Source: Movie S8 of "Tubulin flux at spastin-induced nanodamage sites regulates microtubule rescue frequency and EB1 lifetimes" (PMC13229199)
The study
Spastin pulls tubulin subunits out of microtubules, leaving nanoscale damage that soluble tubulin can fill. Using purified proteins and TIRF microscopy, the authors ask how the nucleotide state and GTP hydrolysis of the tubulin relate to binding of the end-binding protein EB1.

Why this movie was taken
It is the wild-type tubulin case in a series comparing tubulins with different GTP hydrolysis rates. GMPCPP-stabilised, HiLyte647-labelled microtubules were fixed to glass and treated with spastin and ATP, limited so that severing was very rare. The enzyme was removed, then recombinant wild-type α1A/βIII tubulin and 100 nM EB1-GFP were added (5 µM tubulin in the matching figure; not stated for the movie). Left panel ("MTs"): the microtubules. Right panel: EB1-GFP in the same field. Author-added arrows mark EB1 signal: the printed key gives cyan for growth (ends) and magenta for repair (along the microtubule). The printed clock runs from 0.0 to 79.8 s, about 0.2 s per distinct frame. Scale bar 5 µm.

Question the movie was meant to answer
Does EB1 bind the treated microtubules when wild-type tubulin is supplied, and if so where and for how long?

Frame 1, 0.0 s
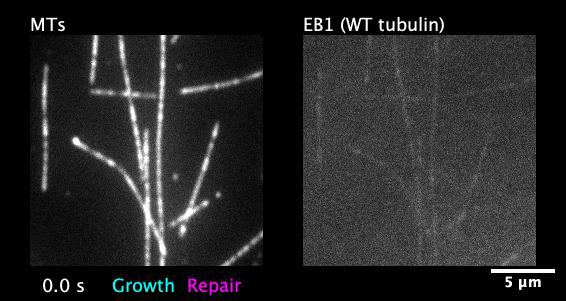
The microtubules here are GMPCPP-stabilised polymers of αβ-tubulin, which resist depolymerising because their nucleotide is hydrolysed very slowly. Spastin, now washed out, used ATP to pull tubulin from their walls, and recombinant wild-type tubulin can now fill the gaps or extend the ends. In other work, EBs bind between neighbouring dimers and favour young lattice still in its GTP conformation roughly tenfold over mature GDP lattice, but bind GMPCPP lattice weakly (PMC7018511). EB1-GFP should therefore report fresh wild-type lattice, as a comet at a growing end or a patch within the shaft, with a lifetime linked to hydrolysis. A gap could also attract EB1 unfilled: EB1 associates about 12-fold faster with structurally disrupted GMPCPP microtubules (PMC6742484). The added tubulin has no signal of its own, so incorporation must be inferred.

The microtubules are long filaments, consistent with rare severing, but their image is a single still, so later breakage or extension can be judged only from EB1's trace. Their mottled labelling cannot be read as damage, since nanoscale gaps lie below the resolution. EB1 only faintly traces the shafts, probably through weak binding to GMPCPP lattice, and no accumulation stands out. This is the baseline for judging later recruitment.

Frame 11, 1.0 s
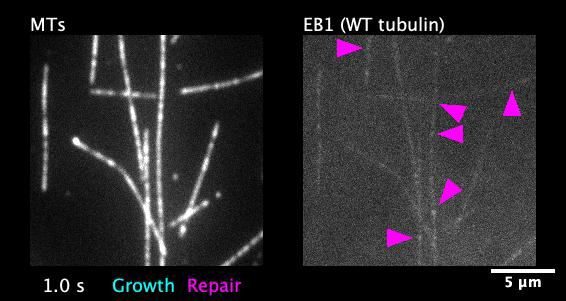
EB1 may be starting to find fresh lattice within the microtubule shafts, though after one second the evidence is slight at most sites. The authors' repair arrows rise from none to six, spread over several microtubules with three on one long filament, and none marks end growth. Two of the marked sites hold a distinct EB1-GFP spot: the lowest on that filament, and the one low on its neighbour, both occupied at 1.0 s. At the other sites the signal is hardly above the shaft baseline.

Flicker is expected from photon noise and from EB1 exchange, which is sub-second at microtubule ends in other work (PMC6398475). A real repair patch should therefore persist as successive molecules rebind. EB1 also contacts several neighbouring dimers, so a gap probably needs more than one or two new tubulins before it recruits well. The arrows may mark the start of patches that become clear later.

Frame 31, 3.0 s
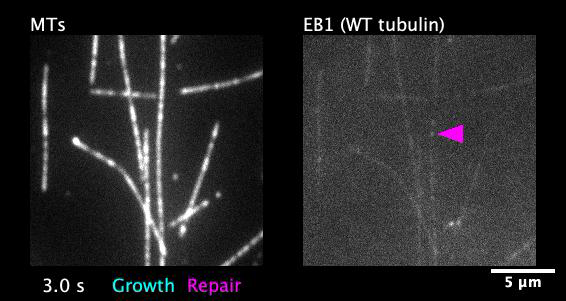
EB1 binding within the shafts is proving brief, with repair arrows falling from six to one in two seconds. Low on the long filament, an EB1-GFP spot refills the same position until about 2.2 s, dimming in between, then merges into the shaft baseline. Low on the neighbouring filament, a spot peaks at 1.4 s and is lost within a few tenths of a second. The recurrence on the long filament fits several EB1 molecules visiting a small receptive site better than random noise. Its loss could mean that new lattice there hydrolysed its GTP and matured, or simply that a few molecules left. The remaining arrow, higher on that filament, marks a weaker site that EB1 revisits from about 1.8 s.

The strongest EB1 signal is an unmarked pair of spots where two short microtubules meet near their ends, at 2.8–3.0 s. This may be early end growth or shaft repair, though overlapping lattices could add to it. EB1 also gathers, unmarked, about 0.4 µm inside the upper end of the far-left microtubule, where end addition and shaft repair cannot be told apart.

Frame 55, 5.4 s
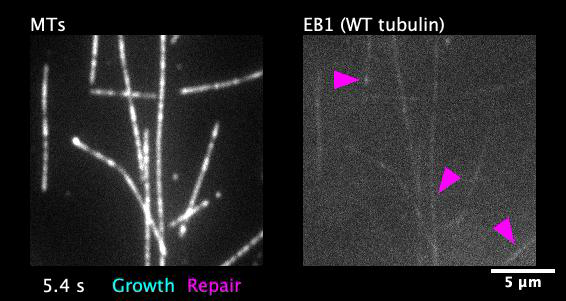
EB1 keeps visiting the microtubules briefly, and most sites change within seconds. The strong pair of spots where two short microtubules meet fell to a faint trace by 3.4 s, although EB1's own trace shows both filaments still in place. Lattice overlap alone therefore cannot explain it, and sustained end growth looks unlikely; a short burst of EB1 binding fits better.

The weak repair mark high on the long filament lasted to about 4.4 s, then gave way to others. About 0.4 µm inside the lower end of a short upper microtubule, EB1-GFP is visible at 4.6 s, weakens by 5.0 s and is back at 5.4 s, as expected if molecules exchange on a small patch of new tubulin. So close to the tip, limited end addition is also possible, though the authors mark repair. EB1 peaks on the lower-right microtubule near 4.8–5.0 s and soon fades. Low on the long filament it has been recurring since about 3.8 s, before the newest mark there. A weak unmarked signal is also building about 2.7 µm below the upper end of the far-left microtubule. No growth is marked.

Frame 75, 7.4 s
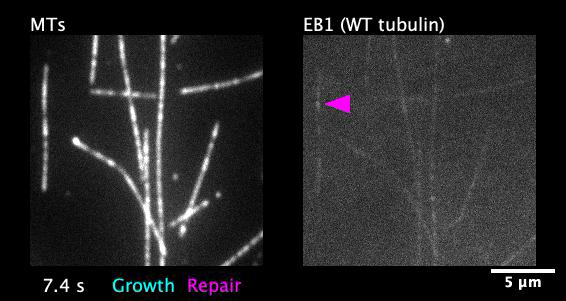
EB1 is returning to one spot low on the long microtubule, now the clearest candidate repair site in this interval. EB1-GFP appears weakly there at 5.6 s, peaks near 6.0 s, sinks toward the shaft baseline, then returns faintly in the same place at 7.4 s, just after the authors' mark disappears. Recurrence at a fixed point suggests that a small patch of new wild-type tubulin stays receptive while individual EB1 molecules come and go. A gap in signal therefore need not mean that the patch has matured, although chance rebinding to the stabilised lattice, or to an unfilled gap, remains possible.

Elsewhere, EB1 leaves the short upper microtubule by about 6.8 s and revisits the lower-right one at 6.4–7.0 s. On the far-left microtubule it appears mid-shaft at 6.0–6.6 s and is then lost, while a site nearly 4 µm higher, weakly occupied since about 4 s, strengthens at 7.2–7.4 s. Because the upper site was already occupied before the lower one emptied, these are separate binding sites and not a travelling comet. No growth is marked.

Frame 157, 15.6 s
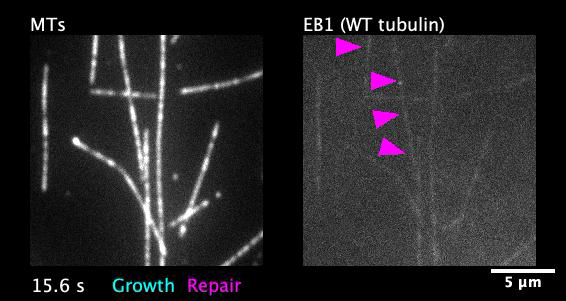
EB1 is now revisiting some shaft sites over many seconds, which strengthens the case for small patches of newly incorporated wild-type tubulin. On the far-left microtubule it fills the upper site strongly from about 7.2 to 8.8 s, fades by 10.0 s, then recurs, unmarked, at the same position until about 13 s. The spot low on the long microtubule lasts to about 9.6 s. On that filament EB1 also recurs, unmarked, close to the end of the crosswise microtubule from 7.8 s onward, though the nearby lattice may contribute there. On the crosswise microtubule, EB1 recurs about 1 µm inside one end from 8.2 to 12.2 s.

Other visits are bright but short: high on the oblique filament at 9.8–12.2 s, and about 4 µm along the upper-right microtubule at 14.0–14.8 s. On the oblique filament, a weak spot at 12.8 s coincides with the uppermost of three sites marked at 15.6 s; the lower two barely exceed the shaft baseline. EB1 appears high on the short upper microtubule at 14.0 s and is weaker by 15.6 s.

Such recurrence suggests molecules exchanging on a local patch whose GTP-dependent state may outlast each binding event, though rebinding to GMPCPP lattice or an unfilled gap remains possible. No end growth is marked.

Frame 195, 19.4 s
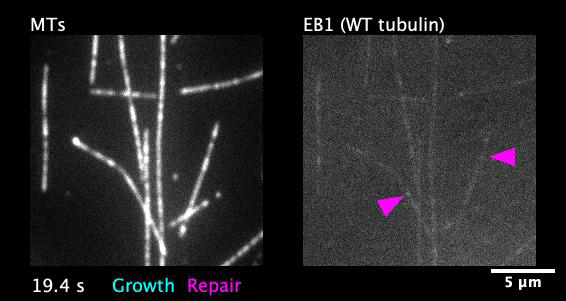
EB1 keeps returning to one site on the oblique filament, a good candidate for a repair patch. Its uppermost marked spot is visible at 15.6 and 16.2 s, dips at 16.8 s, then refills in place to the end of this interval, after the mark has gone. With the spot at 12.8 s, the site has probably stayed receptive for more than 6 s, as expected of a patch exchanging EB1. The middle site is distinct at about 16.2 s but lost by 16.8 s, so it may be only a brief visit.

From about 16.2 s EB1 also recurs strongly, unmarked, about half a micrometre inside the inner end of the upper-right microtubule. It neither advances nor extends beyond the stabilised lattice, which argues against sustained growth. A bright spot near the end of the crosswise microtubule at 17.6–18.2 s is gone by 18.8 s, so brightness alone does not predict persistence. EB1 also visits the outer part of the curved filament, unmarked, from about 18.2 s. New marks at 19.4 s lie farther along the curved filament, beside a weak spot, and on the right-hand microtubule, where evidence is slight.

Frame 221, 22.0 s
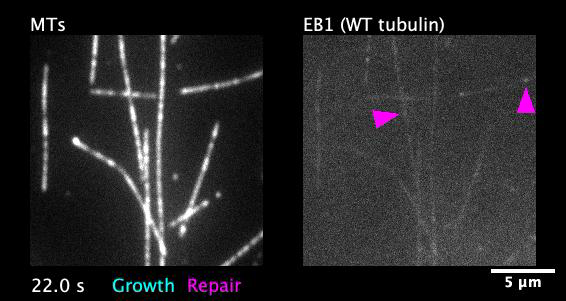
EB1 is returning repeatedly to one point on the curved filament, adding another candidate repair patch. The weak spot first marked at 19.4 s is back in place at 20.4 s, faint at 20.8 s, clearest at 21.2 s and nearly gone by 22.0 s, even though its mark has been removed. A fixed patch exchanging molecules for about 2 s fits this better than one brief visit. By contrast, the marked site on the right-hand microtubule never forms a distinct spot.

On the oblique filament just below its crossing with the crosswise microtubule, EB1 rises above the shaft baseline only for single moments, at 20.8 and 21.6 s. High on the long, straight microtubule, about 2.4 µm above the end of the crosswise one, an unmarked site begins to recur from 20.8 s. The junction of the two short microtubules, bright at 2.8 s, brightens again at 21.2–21.6 s, so this location is revisited, though overlapping lattices may contribute. EB1 is still just inside the inner end of the upper-right microtubule without advancing, and a bright unmarked spot appears on the short upper microtubule at 22.0 s. No growth is marked.

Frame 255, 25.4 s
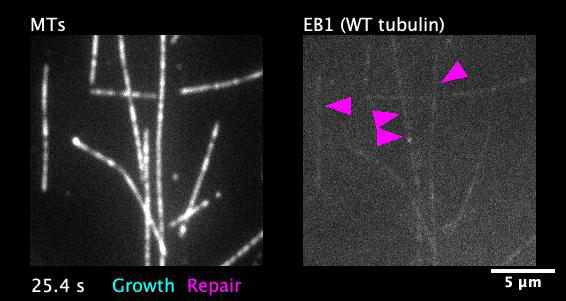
EB1 is sampling two sites about 1 µm apart on the long, straight microtubule that passes the end of the crosswise one. The upper, unmarked site has recurred since 20.8 s, with spots at 22.6 and 23.2 s and a weaker signal afterwards. The lower shows a spot at 23.6 s, none clear at 24.4 s, a distinct marked one at 24.8 s and almost nothing by 25.4 s. Reappearance in place favours exchange at small fixed sites, probably new wild-type tubulin, over a moving comet.

On the neighbouring oblique filament, the mark just below the crossing persists, but its EB1 signal is intermittent and weak. A much brighter spot appears about 2 µm farther down from 25.2 s, too recent to separate repair from a brief visit. EB1 has been recurring at the far-left mark since 23.6 s, at the same upper position it filled near 8 s. A vacancy of several seconds can therefore be followed by renewed binding there, through either fresh tubulin or a lasting favourable defect.

EB1 returns faintly near the inner end of the upper-right microtubule at 24.4 s, without advancing. No growth is marked.

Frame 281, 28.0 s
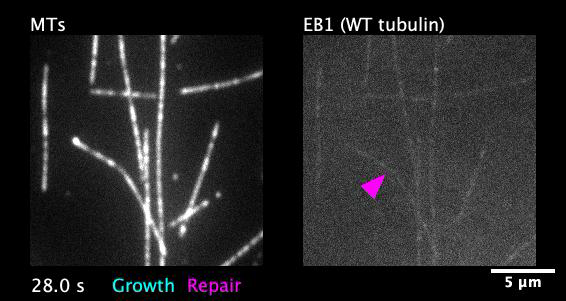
EB1 has returned to the upper of the two sites on the long, straight microtubule, which makes this unmarked position a strong repair candidate. A spot appears there at 25.6–25.8 s, is intermittent from 26.4 to 27.2 s, then returns faintly at 27.6 s and clearly at 28.0 s. It matches the spots seen from 20.8 s, so a small patch may have stayed receptive for about 7 s while EB1 molecules exchanged.

The much brighter spot low on the oblique filament behaves differently: EB1 is strong there at 25.4–25.8 s but gone by 26.4 s, which looks like one brief occupancy, perhaps by more than one molecule. A similarly short spot lies on the long, straight microtubule just below the crosswise one at 26.0–26.4 s. About half a micrometre above it, close to the crosswise end, EB1 resumes recurring from about 26.8 s. On the far-left microtubule, EB1 still fills the marked upper site, peaking near 26.2 s and then fading. Just below the oblique crossing it reappears only weakly, and the new mark on the curved filament has little signal. No growth is marked.

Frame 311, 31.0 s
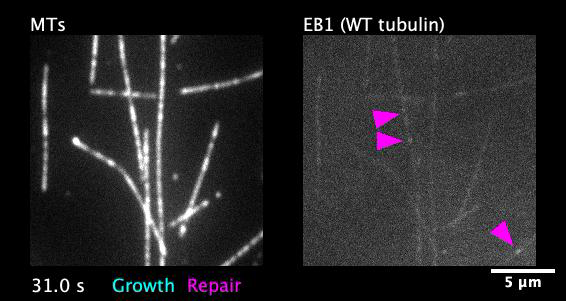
EB1 is sampling two sites roughly 2 µm apart on the oblique filament, below its crossing with the crosswise microtubule. At the upper one it is distinct from 29.2 to 30.0 s, clearest at 29.6 s, sinks into the shaft baseline and is weakly back at 30.8 s. The lower one carries only a faint spot near 29.4–29.6 s, sinks into the baseline, then returns distinctly in place at 31.0 s. Both therefore refill at fixed points, as expected of exchange on small patches of new wild-type tubulin, but neither has been occupied long enough to exclude chance visits.

On the long, straight microtubule, the spot high on the shaft is gone by 28.4 s, while the unmarked site beside the crosswise end keeps recurring. EB1 also binds within the lower-right microtubule at 31.0 s, too recently to judge. The unmarked site just inside the inner end of the upper-right microtubule is occupied again from 30.4 s, still without advancing, so a fixed patch remains likelier than a growing tip. Farther along the same microtubule EB1 recurs weakly until about 30.4 s. No growth is marked.

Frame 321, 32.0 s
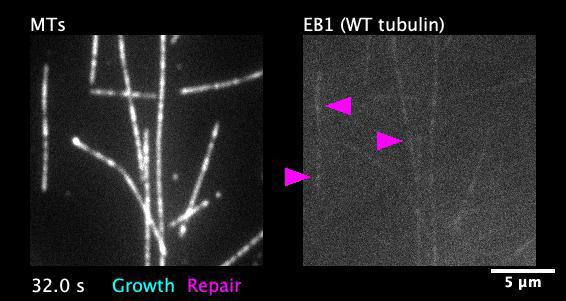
EB1 is leaving two recently occupied sites within a second. On the oblique filament, the lower spot is still in place at 31.2 s, weakens at 31.6 s and has merged into the shaft baseline by 32.0 s, although its mark remains. The spot on the lower-right microtubule fades after 31.4 s, so it looks more like one brief occupancy than a sustained patch. At the upper oblique site EB1 returns at 31.2–31.4 s and is then lost, a further short refill in place.

Just inside the inner end of the upper-right microtubule, EB1 is lost after 31.0 s, returns sharply near 31.8 s and is gone again by 32.0 s. Rapid refilling without advance supports exchange on a fixed patch, probably of new wild-type tubulin. EB1 also briefly occupies the lower end region of the short upper microtubule at 31.8 s, where it bound near 5 s, so limited end addition remains possible there. Of the two new far-left marks, the upper has little signal, while at the lower, about 1.3 µm inside that microtubule's lower end, EB1 is just rising above the baseline at 32.0 s. No growth is marked.

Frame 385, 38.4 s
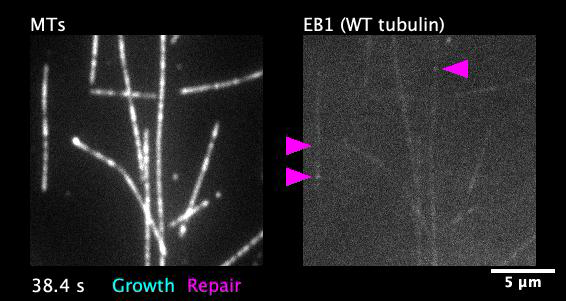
EB1 has settled on a site about 1.3 µm inside the lower end of the far-left microtubule and keeps refilling it. It is well above the shaft baseline from 32.2 s, still present at 33.2 and 34.0 s, absent for a moment at 35.2 s, back at 36.4 s, strongest near 37.2–37.6 s and still there at 38.4 s. Dimming and refilling in place over about 6 s fits EB1 molecules exchanging on a patch of new wild-type tubulin whose EB1-favourable state outlasts single visits, though this cannot time GTP hydrolysis.

On the oblique filament, EB1 refills the lower marked site repeatedly, strongest at 34.4–34.8 s, until about 37 s, and then fades, perhaps through maturation or chance vacancy. Other visits are bright and short: on the crosswise microtubule at 34.6–35.6 s, near one end of a short lower microtubule at about 36 s, and high on the long, straight microtubule at 36.2–37.6 s. At 37.2 s EB1 briefly returns, unmarked, near the lower end of the short upper microtubule; it also recurs inside the inner end of the upper-right one, again without advancing. No growth is marked.

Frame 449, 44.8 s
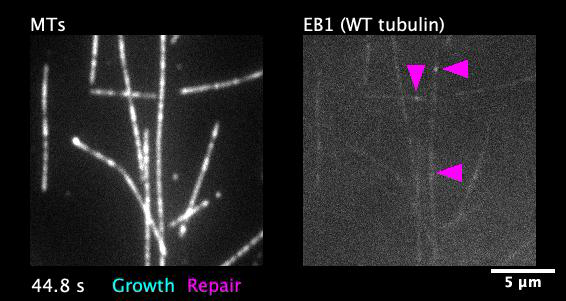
EB1 is filling the site near the lower end of the far-left microtubule almost continuously, making it the strongest repair candidate. Its spot weakens at 39.6 s, is back by 40.4 s and stays bright from 41.2 to 44.4 s; only at 44.8 s, when its mark is removed, does it drop toward the baseline. Counting from 32.2 s, the site has probably stayed receptive for more than 12 s, so a brief dimming need not mean that it has matured.

On the long, straight microtubule EB1 occupies two sites. At the upper, about 2.4 µm above the crosswise end, it is faint at 38.4 s, lost by 40.4 s, then clear and bright from 42.8 to 44.8 s, at the position it visited near 21–28 s. At the lower, about 6 µm below the crosswise microtubule, a modest but steady spot appears at about 43 s and persists under its mark. On the crosswise microtubule a bright spot at 44.4–44.8 s lies where EB1 recurred at 8–12 s. The authors also mark repair at 39.6 s just inside the inner end of the upper-right microtubule, where EB1 keeps recurring without advancing. No growth is marked.

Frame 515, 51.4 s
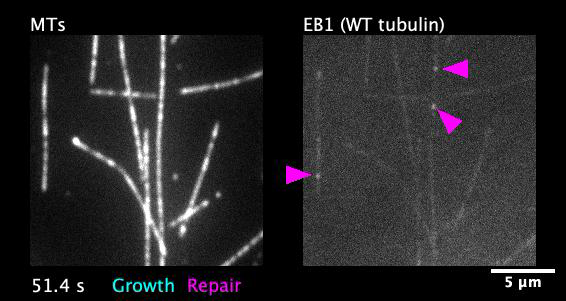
EB1 now holds three shaft sites for many seconds, the most sustained binding so far. The patch about 1.3 µm inside the lower end of the far-left microtubule empties only for moments, near 44.8 and 46.0 s; it is present at 47.0 and 48.0 s, very bright from 49.2 to 50.0 s, weaker at 50.4 s and bright again at 51.2–51.4 s. Counting from 32.2 s, it has probably stayed receptive for about 19 s, although fresh tubulin entering the same gap could have renewed it.

On the long, straight microtubule EB1 keeps the upper site filled throughout, dipping briefly near 47.4 and 49.2 s. The lower site, about 6 µm below the crosswise one, also stays occupied with short gaps. A new spot about 3 µm below the upper site at 51.4 s is too recent to judge. On the oblique filament EB1 recurs at the lower site from 46.2 to 49.0 s and again from 50.6 s. On the crosswise microtubule the spot of 44.8 s is soon lost, then returns very brightly in place at 50.6–51.2 s. These fixed positions favour local exchange over moving comets. No growth is marked.

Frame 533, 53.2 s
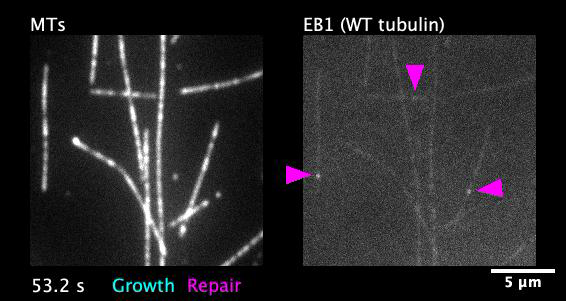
EB1 has refilled the patch about 1.3 µm inside the lower end of the far-left microtubule, extending its run to about 21 s. Its spot weakens after 51.8 s, is faint at 52.4–52.8 s and is bright again at 53.2 s. That fits brief EB1 visits to a lasting patch of new wild-type tubulin, perhaps renewed by further incorporation.

On the long, straight microtubule, EB1 leaves the brief site about 3 µm below the upper one by 51.8 s, suggesting a single visit. The upper site dims near 52.0 s, refills at 52.4 s and still holds a spot, unmarked, at 52.8 s before fading. A new unmarked site appears at 52.4 s, about 2 µm above the lower persistent one. On the oblique filament, EB1 recurs at its unmarked lower site at 51.6 and 52.8 s. The new spot on the right-hand microtubule begins at about 53.0 s and is bright by 53.2 s, too recent to call repair. The crosswise mark has weak signal, though EB1 was bright at that point two seconds earlier; the brief mark on the short upper microtubule is weak too. No growth is marked.

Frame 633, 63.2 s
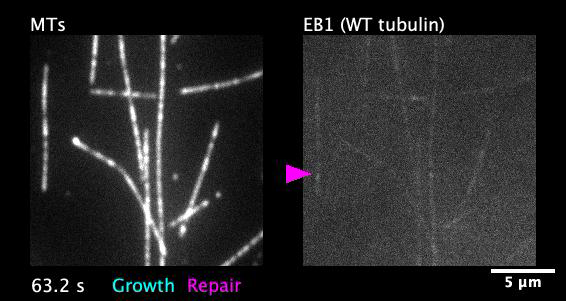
EB1 keeps filling the patch near the lower end of the far-left microtubule, taking its run to about 31 s. It is bright with only momentary dips until about 59.6 s, weakens near 60.0 s, is back by 61.6 s, peaks at 62.4 s and remains at 63.2 s. At growing wild-type ends in other work the EB-binding state decays at about 0.2 per second (PMC7018511), so one patch should rarely last this long. It may hydrolyse slowly between GMPCPP neighbours or be renewed by further tubulin; a persistent EB1-favouring defect is another possibility.

On the long, straight microtubule EB1 stays, with short gaps, at the site about 6 µm below the crosswise one, which it first filled near 43 s. Roughly 2 µm above it, an unmarked site holds a steady spot from 52.4 to 59.0 s and then empties for good within this interval, so a site can also switch off cleanly, as maturation or closure would predict. On the crosswise microtubule EB1 recurs from 60.0 s at the point weakly marked at 53.2 s. The right-hand spot faded by about 54 s, consistent with a brief visit, and EB1 briefly gathered where the curved filament ends against the long one at 58.4–59.0 s. No growth is marked.

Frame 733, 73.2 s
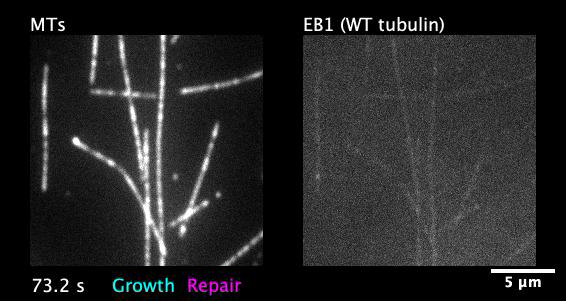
EB1 leaves the patch near the lower end of the far-left microtubule at about 65.0 s and returns to it, unmarked, from 72.4 s, about 40 s after it first settled there. The vacancy of about 7 s is far longer than any earlier one. One patch waiting to hydrolyse is therefore less convincing than maturation followed by renewed tubulin incorporation, or a persistent EB1-favouring defect.

On the long, straight microtubule, EB1 holds the site about 6 µm below the crosswise one for most of the interval. It is absent at 64.4–65.2 s, strong at 66–68 s, refilled from 69.6 s, strongest again near 71.2–71.6 s and lost by 73.2 s, giving about 30 s of recurrence since 43 s.

EB1 leaves the crosswise microtubule at 64.4 s but returns brightly to the same point at 65.4–66.0 s, where the authors mark it. Its spot just below the oblique filament's crossing lasts from 68.8 to 70.4 s, so a single visit suffices. The brightest spot, unmarked, sits about 0.3 µm inside one end of a short lower microtubule at 73.0–73.6 s. So close to the tip, limited end addition is possible, but nothing advances. No growth is marked.

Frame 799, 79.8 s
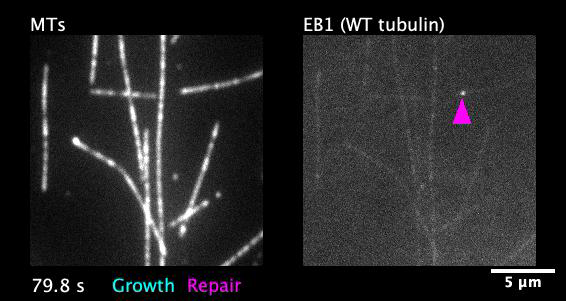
EB1 ends the movie by returning strongly to a familiar site about half a micrometre inside the inner end of the upper-right microtubule. It is absent there at 78.8 s and the brightest spot of the movie at 79.8 s, more than 60 s after EB1 first recurred at this point, without having advanced. That supports a fixed shaft site over a growing tip, though the movie stops before the spot's lifetime can be seen and limited addition near the end cannot be excluded.

The lower far-left patch, refilled since 72.4 s, stays occupied with short dips to the end, stretching its recurrence to about 48 s. On the same microtubule EB1 is also back at the upper site, at 74–75 s and from 76.8 to 79.6 s, where it peaked near 8 s. The site about 6 µm below the crosswise microtubule is still filled on the long one, and the mark high on that filament at 77.6 s matches its upper site, weakly occupied again at 79.8 s. Such long runs probably reflect renewed tubulin incorporation or lasting EB1-favouring defects rather than slowly hydrolysing patches.

EB1's visit at 75.4 s where the oblique filament meets its neighbour is brief, and the high oblique mark at 76.4 s is weak. No growth is marked at any time, so wild-type tubulin here accompanies sparse, intermittent EB1 binding along the shafts.

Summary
GMPCPP-stabilised microtubules, damaged by spastin and then supplied with wild-type tubulin, act as a mostly quiet lattice that EB1 samples at scattered points. EB1 faintly traces the shafts at 0.0 s. From about 1 s, EB1-GFP spots appear on the filaments. Many last a second or two, such as the bright one on the oblique filament at 25.4–25.8 s, while others refill in place: the far-left site near its lower end, almost continuously from 32 to 65 s and again from 72.4 s to the end; a site on the long, straight microtubule from 43 s to the end, and one higher on it from 42.4 to 53.6 s; and the site just inside the inner end of the upper-right microtubule, from about 16 to 47 s and at 79.8 s. The likely mechanism is that new tubulin enters gaps, exchanges EB1 molecules while still in a GTP-like conformation, and releases them as it matures. Tubulin incorporation and hydrolysis are inferred. The microtubule image is a single still, so it cannot show growth or breakage; EB1's own trace keeps the filament ends in place to within about 0.2 µm.

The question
Largely answered for where, partly for how long. EB1 does bind the treated microtubules with wild-type tubulin present, but sparsely, as small fixed spots along the shafts (15.6, 28.0, 51.4 s), some close to ends (73.4, 79.8 s). No growth mark or advancing comet appears. Visits usually last from a fraction of a second to a few seconds, while the best sites recur for about 10 to 48 s. Some marks barely exceed the shaft baseline, and some clear spots are unmarked. In the companion movies with the E254D and E254A tubulins, which hydrolyse GTP slowly or hardly at all, bright EB1 spots are about ten times as many, persist, and include marked growing ends, which fits hydrolysis limiting EB1 here, if conditions match. The movie cannot prove that these sites are repair or give a hydrolysis time without undamaged and tubulin-free controls.

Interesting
1. EB1 returns to the far-left site for about 48 s, though the EB-binding state at wild-type growing ends decays at about 0.2 per second in other work (PMC7018511). The site may hydrolyse slowly between GMPCPP neighbours, be renewed by further tubulin, or be an open defect: EB1 associates about 12-fold faster with disrupted GMPCPP lattice, whatever its new tubulin (PMC6742484). Recurrence is fairly certain, the cause is not. Label the new tubulin, then wash it out while keeping EB1.

2. Several recurrent sites lie roughly 0.4–1.3 µm inside microtubule ends, although others are mid-shaft. Lattice near ends may be damaged or defective more often, or some tubulin may add at incomplete tips. Confidence is low with so few sites. Map many sites against distance from ends, with and without spastin.

3. Shaft sites recruit EB1 while ends show no sustained growth; the bright spot near one tip at 73.0–73.6 s is brief. Tubulin in a gap has more neighbours, so it may incorporate below the concentration that supports visible elongation. Confidence is moderate for the absence of growth and low for the mechanism. Titrate labelled tubulin and compare incorporation at shafts and ends.

